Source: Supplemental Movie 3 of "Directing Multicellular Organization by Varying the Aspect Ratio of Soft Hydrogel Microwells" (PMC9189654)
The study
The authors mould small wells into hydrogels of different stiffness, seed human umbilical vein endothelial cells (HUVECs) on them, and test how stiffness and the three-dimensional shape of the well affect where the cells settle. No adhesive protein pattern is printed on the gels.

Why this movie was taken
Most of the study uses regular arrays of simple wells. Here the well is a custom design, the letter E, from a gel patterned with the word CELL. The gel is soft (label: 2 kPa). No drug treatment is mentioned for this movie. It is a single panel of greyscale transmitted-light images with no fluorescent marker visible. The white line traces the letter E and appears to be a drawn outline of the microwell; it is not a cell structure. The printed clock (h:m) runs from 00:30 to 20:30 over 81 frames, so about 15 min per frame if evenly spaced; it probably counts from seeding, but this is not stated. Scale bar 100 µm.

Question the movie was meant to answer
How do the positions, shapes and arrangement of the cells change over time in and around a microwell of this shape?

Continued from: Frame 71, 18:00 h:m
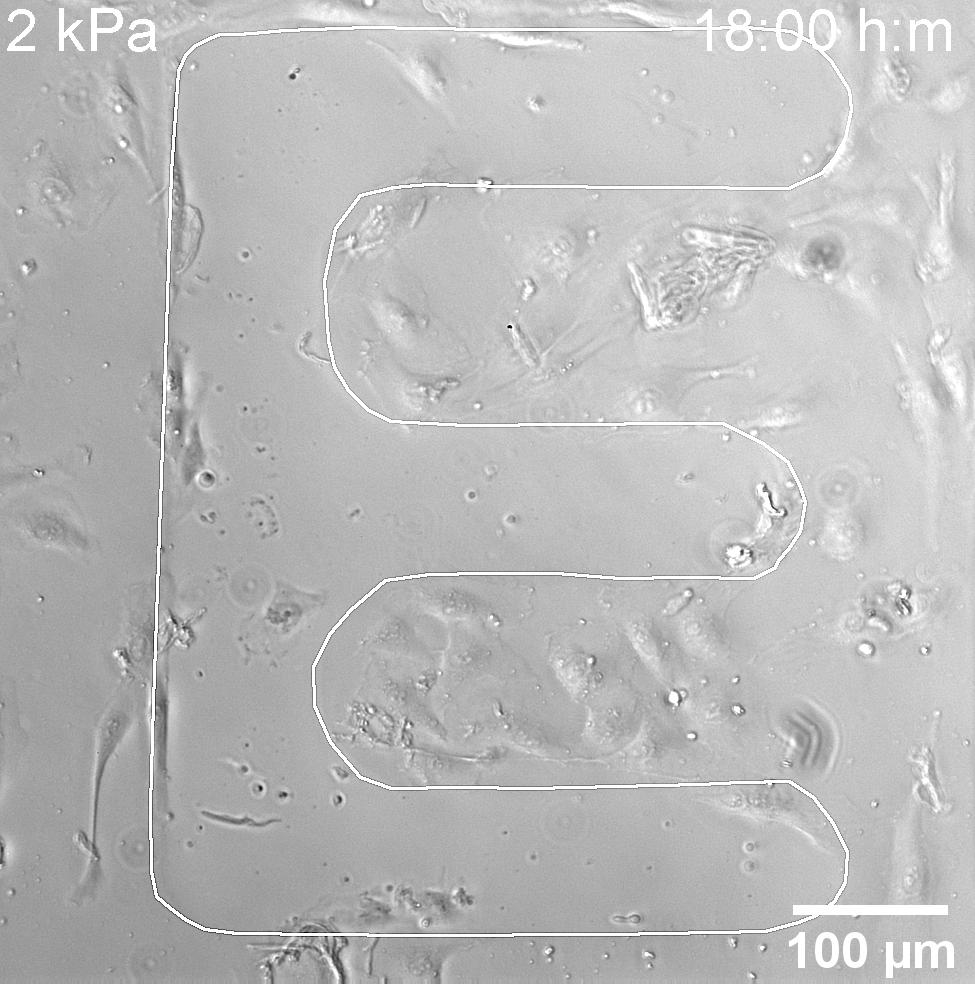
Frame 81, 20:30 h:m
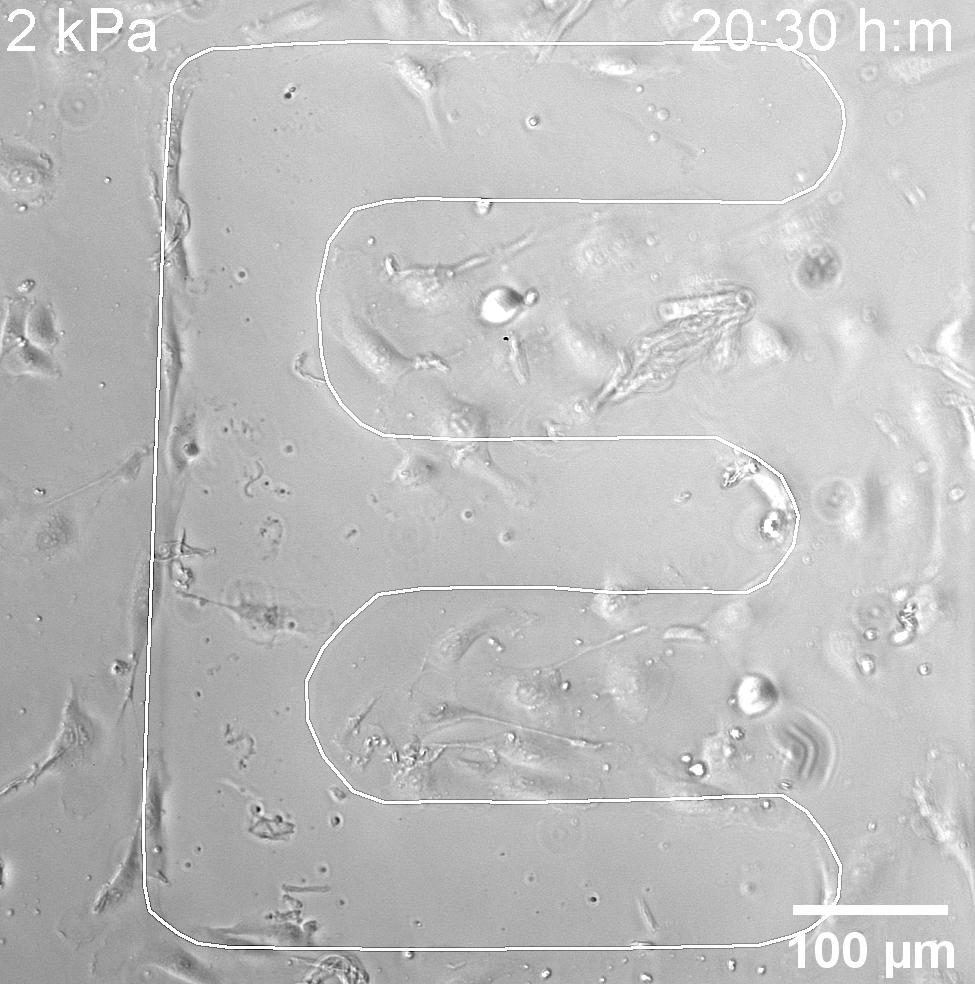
The endothelial cells end the movie lining the straight spine, where elongated cells lie nearly end to end, while most of the letter's other borders are bare. Cells lie close to the wall along nearly 80% of the spine, as at 18:00, so this line has held. The probable daughters in mid-spine moved apart along the wall, extending the file, and cells have also stretched along the outer side of the lower spine. The lower-spine cell on open floor has sent a process back to the wall, suggesting that protrusions gain a firmer hold there.

At the tips, the broad cell in the lower arm slid round the curve; by about 19:15 its bulk seemed to lie across the border, leaving a thin arc inside. The middle arm's resident cell pressed into the upper curve by 19:15 and stayed. The border still leaks: a cell between the upper arms pushed a fan at 19:00, then a thin process, into the middle arm, and a second body crossed that edge by 20:30.

Two cells between the arms have newly rounded up, probably for mitosis, but detachment remains possible. Counted roughly by eye, the letter holds about 13 cells against 22 at the start, and the gaps between its arms about 18 against 12. So the well organises the occupants it keeps, above all along the spine, without gathering the population. Whether curvature, extra adhesive area or gel mechanics drives this is unresolved here.

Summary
HUVECs crawl by actin-driven protrusion and actomyosin contraction. Where a crawling cell meets the well wall, it often stretches along it, probably because adhesions and stress fibres last longest in that direction. At 00:30 the cells were scattered, and many were spread in all directions. By 03:00 many had polarised, and by 05:30 one lined the middle arm's curve as a thin arc. Capture was reversible at first: cells lay close to the spine's wall along about 8% of its length at 00:30, a third at 08:00 and a sixth at 10:30. It then built up to about half at 13:00 and 80% from 18:00 to 20:30, through cells arriving from the floor, entry from outside and a probable division. Elsewhere contacts came and went: the lower arm's base line formed by 10:30, broke up by 13:00, re-formed by 15:30 and was ragged by 18:00. Rounding followed by pairs and re-spreading shows continuing division.

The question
The movie answers the question partly. Shapes change from broad and round (00:30) to polarised (05:30), the letter's floor empties (10:30, 15:30), and the remaining cells increasingly line its spine (13:00 to 20:30). Cover along the letter's border as a whole does not rise, and cells cross it both ways. By rough eye count the letter falls from about 22 cells to 13, while the gaps between its arms rise from about 12 to 18, so the well does not gather the population. There is no stiff E for comparison. In the study's companion movie of round wells, floors on 2 kPa gel are largely bare and rims lined by 13:30, whereas cells still spread across wells of 35 kPa gel, so softness probably matters here too. Seeding density, gravity and cell-cell contact remain unseparated. Loose debris drifts toward the spine at about 130 to 190 µm/h, so a slight tilt or flow could also bias which wall fills.

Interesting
First, one wall fills and others do not. By 20:30 the spine is well lined, whereas the letter side of the gaps' rounded ends is bare, as are most of the arms' straight inner edges. Avoidance of convex surfaces, known for other adherent cells (PMC6162274), could explain the rounded ends but not the straight edges; access, drift or wall slope may matter. Confidence is moderate for the pattern and low for a cause; rotating the letter and imaging wall profiles would test it.

Second, neighbours may help capture. A free spine cell touched a wall-bound neighbour at about 10:45 and reached the wall by 12:15. The authors describe lone cells in soft round wells moving to the edge after meeting another cell. Confidence is low from one event; tracking contacts with VE-cadherin blocked would test it.

Third, a mid-spine cell rounded at 17:15 to 17:30, and two bodies lay in line along the wall by 17:45. The wall, or adhesions left through mitosis, may orient daughters and so extend the file. Confidence is low from one event; labelled chromatin and paxillin, followed through many wall divisions, would test it.

